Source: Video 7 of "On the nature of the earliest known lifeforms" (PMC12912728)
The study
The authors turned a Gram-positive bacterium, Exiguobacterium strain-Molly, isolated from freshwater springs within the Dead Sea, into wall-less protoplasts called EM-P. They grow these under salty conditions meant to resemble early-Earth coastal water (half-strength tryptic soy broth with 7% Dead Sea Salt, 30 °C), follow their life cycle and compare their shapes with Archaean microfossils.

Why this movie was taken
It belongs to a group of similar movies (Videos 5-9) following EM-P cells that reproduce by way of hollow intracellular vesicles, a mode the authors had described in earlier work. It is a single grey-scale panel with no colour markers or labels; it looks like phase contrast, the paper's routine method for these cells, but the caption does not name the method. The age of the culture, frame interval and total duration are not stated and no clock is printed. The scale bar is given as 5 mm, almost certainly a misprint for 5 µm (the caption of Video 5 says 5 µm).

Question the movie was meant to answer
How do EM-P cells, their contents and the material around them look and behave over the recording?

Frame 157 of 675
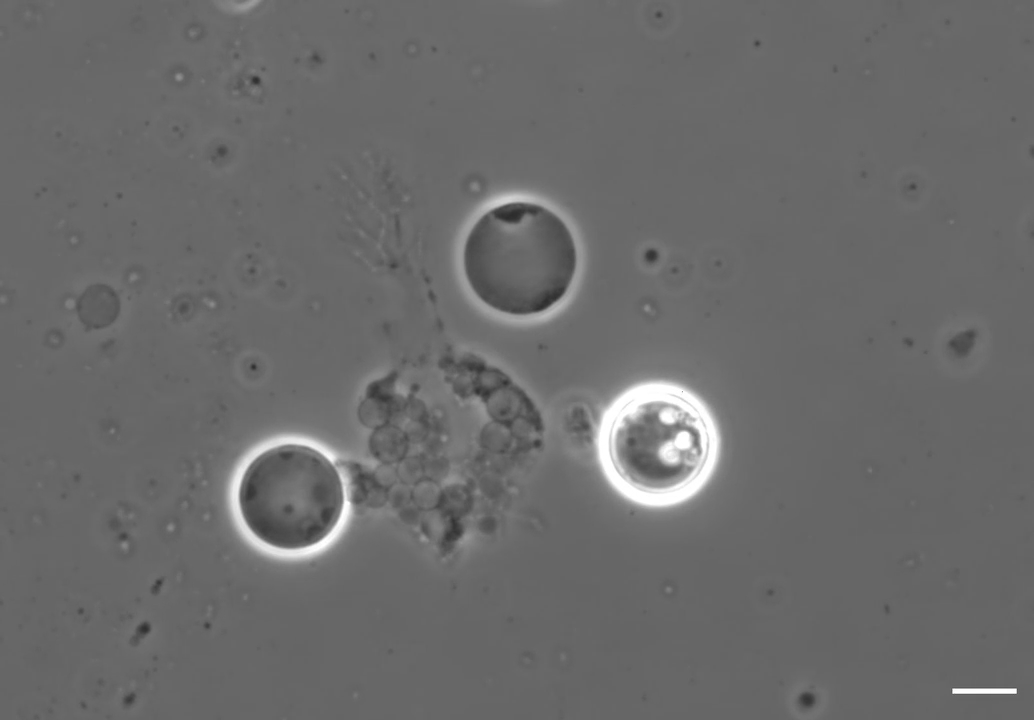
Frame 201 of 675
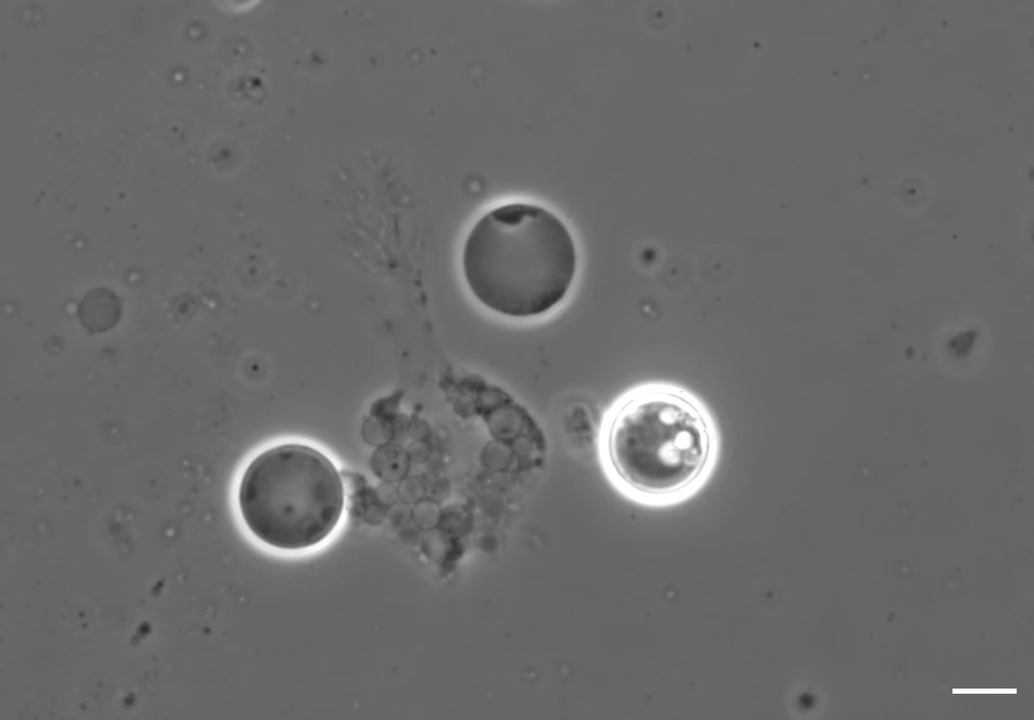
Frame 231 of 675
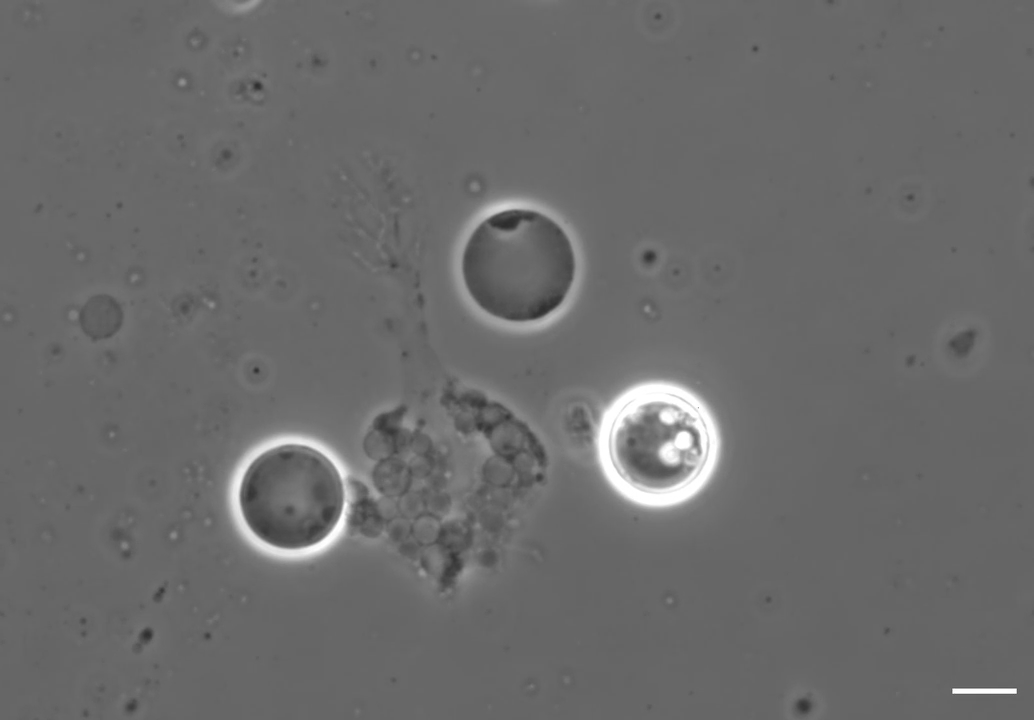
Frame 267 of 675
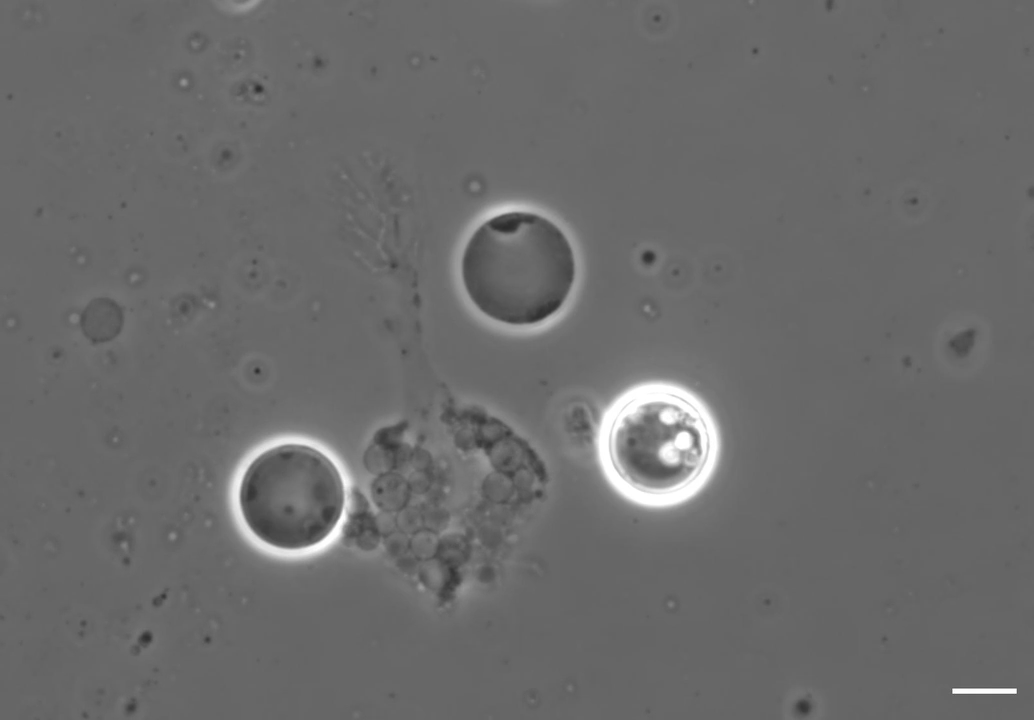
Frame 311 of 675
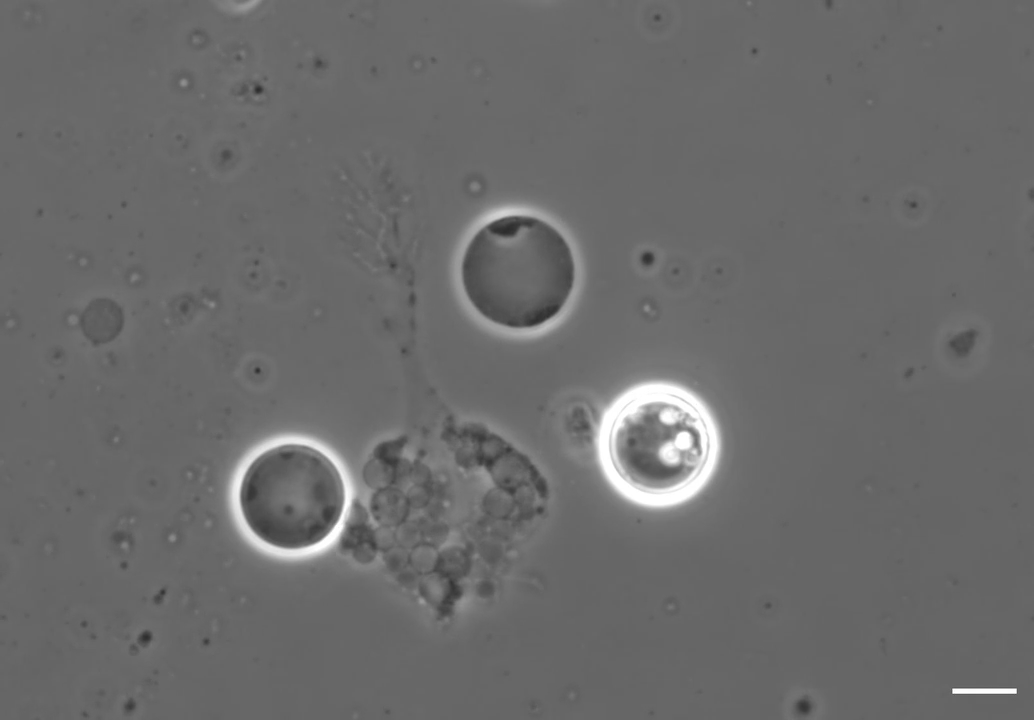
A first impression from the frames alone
Two strands, or the two edges of a sheet, appear to close into one thread. Seen: around frames 154-230 a main beaded strand runs to the tip of the dense arc, while a separate row of beads lies beside it, toward the opposite vesicles. By about 311-364 the main strand has swung over to the bead row, and one thread leaves a funnel whose concave edges reach both sides of the cluster mouth. The notes describe the funnel but not this merging. Known: membrane tubes drawn from one membrane can coalesce like a zipper to lower their energy, and a tense sheet has concave edges. Inference: the link is probably two tethers zipping together or a ribbon of envelope collapsing to a tube. Two polymer strands merely lining up would look similar.

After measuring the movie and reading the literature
A thin film narrows into one thread
In one burst wall-less bacterial cell, a faint film between a fixed tuft of debris and the drifting cell remains narrows from its sides into a single thread; the two separate threads first suspected are not seen, and what the film is made of was not tested.

This is one event in one cell, with no dye, focal series or clock, so composition and mechanism are untested.

A wall-less EM-P cell has burst, leaving a cluster of vesicles whose open mouth faces a fixed tuft of debris. The first reader saw two strands, or two edges of a sheet, close into one thread. The closure is real, and the two-edges reading fits better.

With stretched contrast, the region between tuft and mouth is a grey wedge with concave borders. It is darker than the medium beside it in 38 of 38 measurements of this film, or 36 of 38 on a stricter test; empty background shows no offset. Only the right border has a dark beaded rim. The supposed second row is a blurred speck and one bead, both nearly still. The speck stays beside the strand to the end, but it is not a strand.

The film narrows from about 41 to 7.5 pixels at one row, 3.3 to 0.6 µm if the bar is 5 µm. The narrow part advances about 5.6 µm toward the cluster, in order at five of six rows; the sixth is crossed by a speck and bead. It gains on the retreating lip while the two lips keep their spacing to within about a pixel from frame 201 to 401. Beads on the upper thread swing sideways and draw closer, so lengthening happens lower down. Refocusing ended earlier and static cells stay sharp.

How it narrows is open. Summed darkness stays level at one row, as if material gathers sideways, but halves at two others, as if the film stretches and thins. Edge shape does not separate a flat film from a hollow funnel.

Videos 5 and 6 appear to show the same cell with a continuous envelope arc, which favours membrane; released DNA or gel remains possible. In Video 8 thread and cluster shorten together by 11 to 15%, which suggests tension but could be returning flow. Video 9, another field, has threads but no closure.

The paper already captions this movie as forming long strings of membrane debris, and shows strands in Figure 2 and Appendix figure 6 and sheets in Appendix figure 43. I found no account of a sheet becoming a string, but several supplementary figures were not opened. What remains is a modest case: a thin sheet drawn between two anchors narrows to a thread.

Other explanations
1. Two tethers zipping into one (first reader): about 8%. For: an advancing Y-like junction. Against: gap darker than outside in 38/38 (36/38 on the stricter test) and no left rim. The speck still beside the strand at the end is a blob, not a strand.

2. Gel of released DNA, cytoplasm or polymer drawn into a thread: about 30%, overlapping 'film'. For: it would also give a filled wedge and shortening in Video 8; EM-P cells release DNA on lysis. Against: sharp edges and earlier envelope arc, neither decisive. Untested without dyes.

3. Hollow funnel or tube drawn from an open vesicle: about 30%, overlapping the membrane reading. For: concave edges. Against: one thickened edge and an open mouth. Fits do not decide.

4. Plain stretching and necking, without sideways gathering: about 45% as the mode of narrowing. For: summed darkness halves at rows 385 and 430. Against: it is steady at row 375.

5. Ribbon turning edge-on: about 10%. Against: ordered advance at 5 of 6 rows.

6. Focus change: under 5% for the closure; sharpness is flat after f131. Small height changes of the film are not excluded.

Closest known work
PMC12912728 (source, opened by keyword): the nearest. Same movie; strings and film-like debris both reported. What is left as new: seeing one film narrow into one string, with its measured course.

PMC10963365 (same group, opened by keyword): hollow filaments, membrane tethers between daughter cells, tubes becoming strings of beads, debris and DNA release on lysis. Differs: filaments arise on living cells; no narrowing film found in the passages read.

PMC3211838 (opened by keyword): lipid nanotubes with junction necks; cites the tube coalescence method. Differs: pure lipid tubes, no open film.

PMC1305367 (coalescence of membrane tethers; could not be opened): nearest to the first reader's zipper, so that comparison is unchecked.

PMC11214096 (listing only): nanotubes becoming sheets. PMC4834629 (listing only): lysis fragments becoming vesicles.

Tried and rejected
Fringe-maximum edge finder: jumped between features, replaced by gradient tracking, which still shows two abrupt steps. Summed darkness: wide window not constant, core steady at 1 of 3 rows. Edge-shape fits: circle vs line-plus-exponential rms 0.89 vs 0.82 px (f291), 0.68 vs 0.94 (f401), 1.26 vs 1.03 (f457); the f351 trace failed. Absolute lip separation and tuft distance from a check dropped, as they contain arbitrary offsets. First averaging script ran out of memory. Literature searches listed no bacterial film-to-thread case.

